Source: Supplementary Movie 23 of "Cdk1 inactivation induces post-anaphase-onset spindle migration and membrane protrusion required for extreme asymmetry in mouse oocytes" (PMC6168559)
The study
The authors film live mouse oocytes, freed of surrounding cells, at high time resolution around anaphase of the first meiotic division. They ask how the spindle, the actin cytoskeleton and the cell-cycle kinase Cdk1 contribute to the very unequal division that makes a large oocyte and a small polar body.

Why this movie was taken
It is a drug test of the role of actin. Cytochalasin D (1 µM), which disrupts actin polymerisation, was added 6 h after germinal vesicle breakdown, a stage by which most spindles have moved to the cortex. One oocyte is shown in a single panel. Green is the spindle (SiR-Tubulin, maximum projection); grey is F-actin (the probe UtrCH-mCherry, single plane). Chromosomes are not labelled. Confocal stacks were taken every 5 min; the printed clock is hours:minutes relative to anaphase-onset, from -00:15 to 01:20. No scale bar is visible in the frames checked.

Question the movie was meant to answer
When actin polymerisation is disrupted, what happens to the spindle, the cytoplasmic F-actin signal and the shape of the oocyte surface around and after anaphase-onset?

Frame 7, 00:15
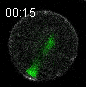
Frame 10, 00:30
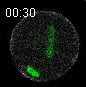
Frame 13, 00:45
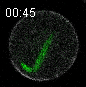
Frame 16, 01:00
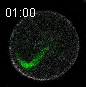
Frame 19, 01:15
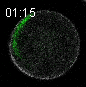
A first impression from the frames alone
Separated anaphase halves come back together and form one continuous microtubule structure. The frames show no SiR-Tubulin bridge at 00:20-00:30. The inner array then advances as a body, its deep end following, until it meets the outer array around 00:45. By 00:55-01:00 a smooth bright bend joins them, and they stay joined to the end. Anaphase is normally irreversible because a furrow isolates the products. Here the cytoplasm has no barrier, so microtubule motors or crosslinkers may recombine the halves and could return both homologue sets to one spindle. Regrouping may be known from other ways of suppressing the polar body, but the time course and geometry here deserve study. SiR-Tubulin is taxane-based and could promote bundling.

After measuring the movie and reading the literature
Separated spindle halves rejoin when division is blocked
In one mouse egg cell whose actin was disrupted so that it could not pinch off a polar body, the two microtubule bundles left after anaphase looked apart for about 15-20 minutes, then met and moved on as what looks like one bundle.

In a normal first meiotic division the mouse oocyte separates its homologous chromosomes and walls one set off in the polar body. Here actin was disrupted, so anaphase ran without a furrow. The question is whether the spindle halves, once apart, come back together. What could not be tested comes first: one oocyte (1 of 1), no chromosome label, a maximum projection, and no second film with anaphase and a lasting block of cytokinesis.

In projection they do meet. A bridge is measurable until 00:15. From 00:20 to 00:35 it falls to cytoplasmic noise (2.0-4.3), while the gap shrinks from 22 to 12 pixels in a 77-pixel oocyte. By 00:45 there is one connected body (minimum 44), by 00:55-01:00 the bend is its brightest part, and it then moves along the cortex as one piece until 01:20. The cell itself is not seen to rotate.

The first reader's account needs one change: the inner array first grows, from about 25 to 41 pixels, with its deep end nearly fixed, and only later moves as a body. This resembles microtubule re-growth between meiosis I and II; in movie 28 a new spindle re-forms around the retained chromosomes, though later.

A signal test gives a mixed answer. Total tubulin is conserved through contact (24.1k to 24.4k, then 26.4k and 25.2k), which speaks against simple overlap. But by 01:10-01:20 it has dropped to 15.7-17.7k, and the outer array was dimming before contact. So part of the outer array may dissolve rather than join. I put real physical joining at about 60%.

In the 2 of 2 films followed past completed division (movies 26, 28) a cell boundary separates the sets and they do not rejoin. That fits lack of a barrier as the cause but does not prove it, since the drugs also differ. Motor action and chromosome reunion are inference, and SiR-Tubulin may help bundling.

The source paper uses this oocyte for F-actin and absent migration. Figs 4g, 5f and Supplementary Fig. 11d stop at 00:10, and no text or legend found mentions rejoining. The nearest opened paper, PMC8629431, blocks cytokinesis with cytochalasin B but does not describe this in the passages read. What is new is the timing and geometry in one mouse oocyte. From memory, sets uniting after polar body block in oysters and spindle fusion in frog extract are known; searches did not retrieve those papers. I rate it a real, unremarked, probably known kind of event.

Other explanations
1. The outer array largely disassembles and the inner array takes its place: about 15%. For: late signal (15.7-17.7k) is nearer inner alone (about 13k) than both (about 25k), and the outer dims before contact. Against: no loss at contact, and the outer arm is still visible at 00:55-01:00. Side-on packing in a maximum projection could also lower the sum.
2. Overlap at different depths: about 13%. For: maximum projection, crossing look at 00:50. Against: smooth bend, conserved sum at contact (overlap should lower a maximum-projection sum) and common movement for 20 min or more.
3. Bulk or cortical flow gathers two arrays side by side without joining: about 10%. For: fast sweep along the cortex after 01:00. Against: one body with no visible boundary. Whole-oocyte rotation as driver is not supported.
4. Never separated, dim bridge only: about 2%; noise-level gap for four frames, though a few microtubules below detection cannot be excluded.
Modifier: SiR-Tubulin (100 nM, taxane-based) may aid bundling; the paper's MAP7-GFP comparison covers ordinary anaphase only. Untested here.

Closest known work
Nearest opened: PMC8629431 (keyword passages): mouse oocytes with cytokinesis blocked by cytochalasin B for chromosome analysis. Same kind of block; no rejoining of spindle halves in the passages read. Left as new against it: the time course and geometry of the two microtubule arrays meeting.
PMC3690527 (opened): Cdc42 inhibition blocks second polar body formation in activated MII mouse oocytes; mostly two nuclei or distorted spindles with scattered chromatids, no reunited spindle. Different division and outcome.
PMC3878103 (opened): MKlp2 inhibition, polar body failure with arrest at metaphase I or telophase I; no rejoining described in the passages read.
PMC8013787 (opened): no match for cytochalasin, cytokinesis or latrunculin.
From memory only, unverified leads: 'united bipolar' meiosis II after first polar body block by cytochalasin B in Pacific oyster (Guo and colleagues, 1990s); dynein-dependent spindle fusion in Xenopus extract (Gatlin and colleagues, 2009). Searches 29 and 30 did not return them. The 'known kind' label leans on these leads.

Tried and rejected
Bridge missed through noise: rejected with a cytoplasm null and the positive case at 00:10-00:15. Whole-oocyte rotation: 0-4 degrees per step, 6 at the last, weaker correlations late. Repeated frames, saturation: none of note. Signal-conservation test: supports joining at contact, goes partly against persistence of both arrays later. Tracking the arms after contact failed after about 00:55 because the kink finder is unstable. Automatic component counts in movies 26 and 28 mix tubulin with brightfield tint, so the images were used.

